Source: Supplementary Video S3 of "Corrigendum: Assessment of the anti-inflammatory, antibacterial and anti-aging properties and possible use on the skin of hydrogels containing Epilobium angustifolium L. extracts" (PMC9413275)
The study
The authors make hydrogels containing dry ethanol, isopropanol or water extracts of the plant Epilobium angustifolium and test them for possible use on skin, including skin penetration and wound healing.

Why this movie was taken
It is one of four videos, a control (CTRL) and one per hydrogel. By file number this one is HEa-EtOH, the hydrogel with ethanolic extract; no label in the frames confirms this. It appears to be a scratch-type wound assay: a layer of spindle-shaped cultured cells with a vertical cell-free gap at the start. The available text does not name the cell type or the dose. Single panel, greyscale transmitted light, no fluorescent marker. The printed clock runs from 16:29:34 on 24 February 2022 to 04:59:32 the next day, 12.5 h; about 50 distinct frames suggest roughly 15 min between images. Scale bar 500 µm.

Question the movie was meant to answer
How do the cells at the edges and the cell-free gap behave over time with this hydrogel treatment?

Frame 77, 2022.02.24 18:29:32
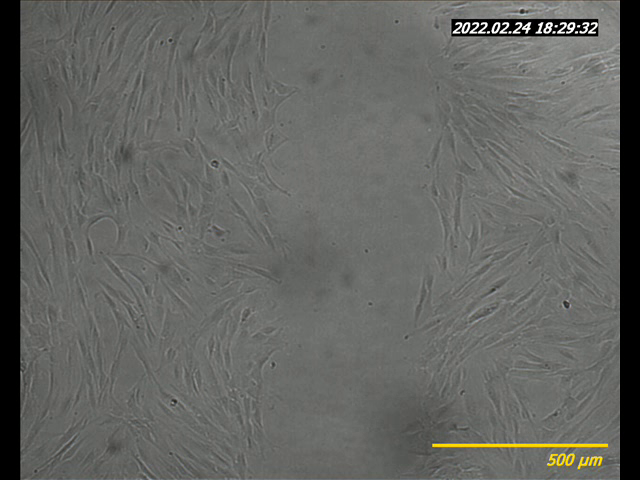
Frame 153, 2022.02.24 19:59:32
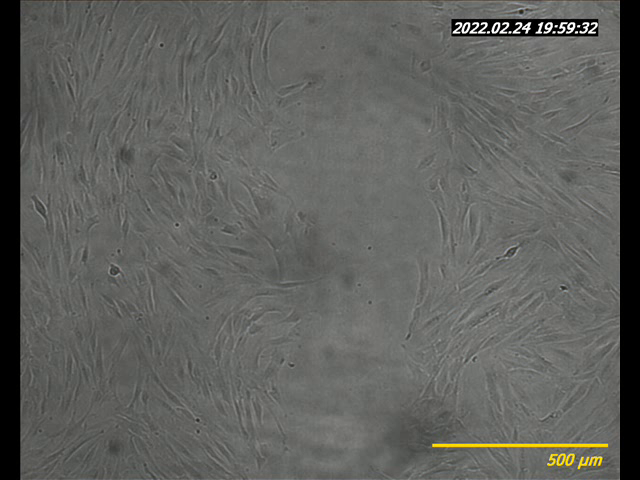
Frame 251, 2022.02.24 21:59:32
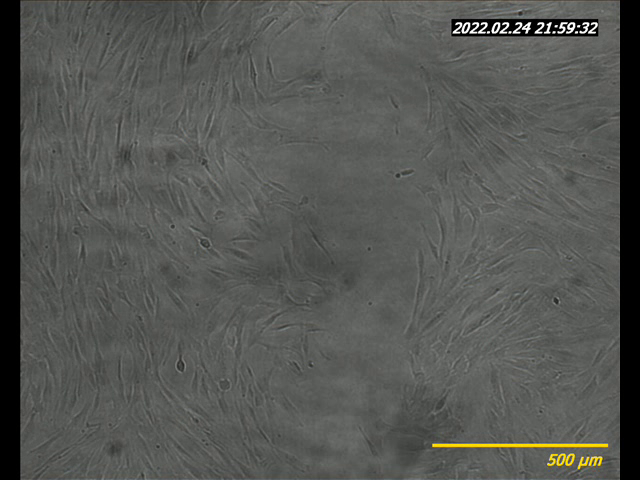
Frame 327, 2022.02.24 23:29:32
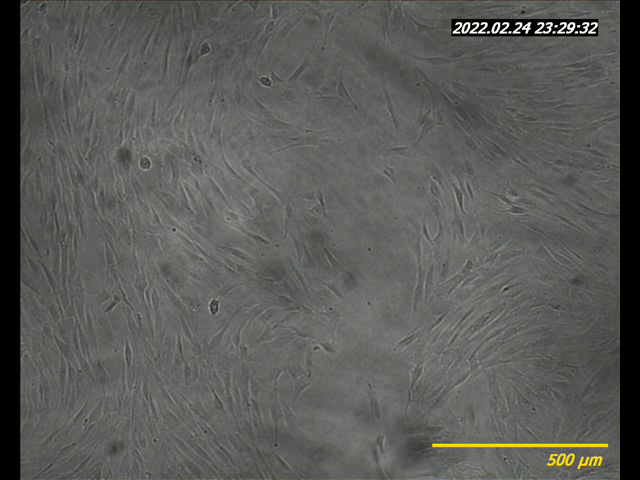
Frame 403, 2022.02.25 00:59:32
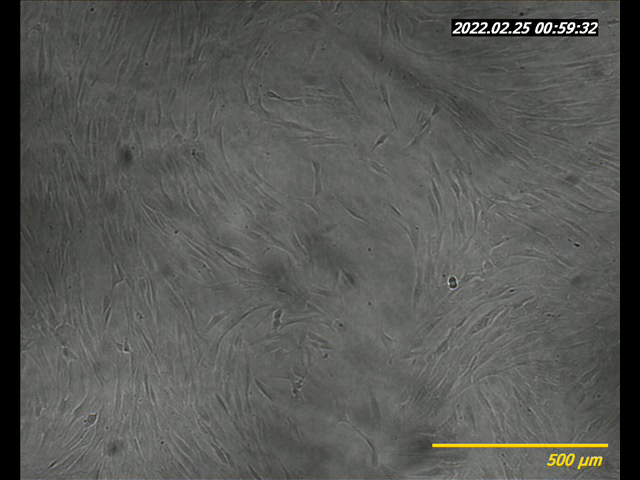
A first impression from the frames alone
Division appears to free cells from a static margin into the gap. Seen: two touching spheres at the slower edge at 20:29 become small spread cells by 20:59. Small cells that are probably their daughters lie roughly 75–110 µm inside the gap by 23:29, while neighbouring undivided edge cells barely move. Established: mitotic rounding dismantles many focal adhesions, which are rebuilt afterwards. Inference: division may reset an edge-parallel cell so that its daughters can repolarise towards open space, helping infill beyond adding cell number. This rests on one pair followed at 30 min intervals.

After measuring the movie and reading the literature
Edge cell turned toward gap before dividing
In a scratch-wound film of human skin fibroblasts, both daughters of one edge cell moved about 110–120 µm into the gap, but their mother had already been turning toward it for two hours; in the four films, only 3 of 7 margin divisions that could be followed sent any daughter into the gap.

First, what could not be tested. There is no division inhibitor, no nuclear label and no matched comparison of divided and undivided edge cells, so cause is inferred throughout.

The movie is a series of human dermal fibroblast stills 30 minutes apart. The first reader thought division had released a static cell from the slower right margin. The movements were reported correctly. The pair at 20:29 becomes two small spread cells by 20:59, both followed from still to still. By 23:29 they were 105 and 85 µm into the gap, and half an hour later 122 and 112 µm. Two undivided spindles nearby moved less than 10 µm across the gap axis. Drift is negligible.

The interpretation fails on what came before. The mother was close to edge-parallel only at 17:59. Over two hours her long axis swung from 7 to 48 degrees away from the margin and her body moved 26 µm gapward. In this one cell, turning preceded rounding.

Across the four movies I could follow seven margin divisions. One sent both daughters into the gap, two sent one, and four sent none that I could identify. The two partial cases are in the untreated control, one of them of uncertain mitotic status. Two of the four negatives lay slightly behind the free edge, so they are weak matches. Three cells, one each in this movie, Video2 and Video4, entered the gap with no rounding seen, covering 97–202 µm. They were picked because they left, two began angled to the edge, and a hidden division is possible in the Video2 cell.

Some measurements favour a role for division. The daughters (32–35 µm/h) outpaced the mother's last hour (about 19 µm/h), and one control daughter reached 40 µm/h, above all three leavers at 22–37 µm/h. The turning may also be part of preparing to divide.

I commit, at about 65% and for this cell only, to a mother already leaving who divided on the way. A post-mitotic burst may have contributed: the upper daughter paused 1.5 hours and then moved, as newborn embryonic skin mesenchyme does before about three hours of persistent migration (PMC10553821). Daughters normally refill the mother's footprint (PMC7614879), which argues against mitosis erasing direction.

The source passages read measure only closed area. The one figure supplied, Figure 7, shows another experiment; Figure 5 and Supplementary Figure S2 were not available to view. Dispersal of newborn skin mesenchyme is already in print; whether division speeds exit at a scratch edge stays open.

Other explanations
(1) Division itself frees a static edge cell, as claimed (about 10%). For: 3 of 7 followed divisions sent at least one daughter in; 2 of 2 measured undivided neighbours stayed; the upper daughter left only after division. Against: the parent turned first (1 of 1); 4 of 7 divisions sent none in.

(2) A general post-mitotic burst of movement added to a direction already taken (about 20% as the main cause; may coexist with the best explanation). For: daughters faster than the parent; one control daughter at 40 µm/h; a 1.5 h pause then movement in the upper daughter, like the published pause and 180 min run. Against: 2 of 3 leavers with no division seen were as fast as the daughters.

(3) Gap cells came from elsewhere (under 5%): both can be followed still to still, though 30 min gaps leave some room.

(4) Drift, splice or focus artefact (under 1%): checks.

(5) Hydrogel effect: not supported; partial repeats are in the control, and one well per condition is shown. The source calls its 10 h closure differences not significant.

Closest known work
PMC10553821 (opened) is the nearest: newly divided embryonic dermal mesenchymal cells separate, often pause, then migrate fast and persistently for 180 min, with about 50% more displacement than non-dividing cells and more entry into condensates. Same: skin mesenchymal lineage, a pause then hours of displacement. Different: embryonic skin with populations compared, no scratch. Left as new: only whether this occurs at a scratch edge, which 7 events do not establish.

PMC7614879 (opened): retraction fibres normally guide daughters back to the mother's footprint. MCF10A epithelial cells, no wound; argues against mitosis erasing direction.

PMC6131553 (opened): polarised divisions in migrating keratinocyte sheets; epithelial, no wound edge.

PMC9106588, PMC10104879 (search abstracts only): adhesion loss at mitotic entry.

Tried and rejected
Automatic detection of rounded cells found the target pair but mixed in debris and compact spindles; used only to find candidates. A divided-versus-undivided statistic was not possible: 7 followed events, several in crowded rows.

The 7 events: main s7 (both in); control s13–14 (one in); control s7–10 (one in; no clear bright doublet, so mitosis is uncertain); Video4 s11 (none; behind the edge); Video2 s8–9 (none; first row); Video2 s6 (none; behind the edge); main s14 lower right (none identified to s20, in a crowded row).

Left unscored: main s9 left (mixes with a long leading cell); main s13–14 upper left (no clear gain in 2 h); main s14 upper right (one daughter 63 µm in 2 h, identity uncertain after s16, would favour the claim if right); a small cell at the top right, s6–s11, ring-like at s6. The list covers margins I reviewed by eye and is not a complete census.

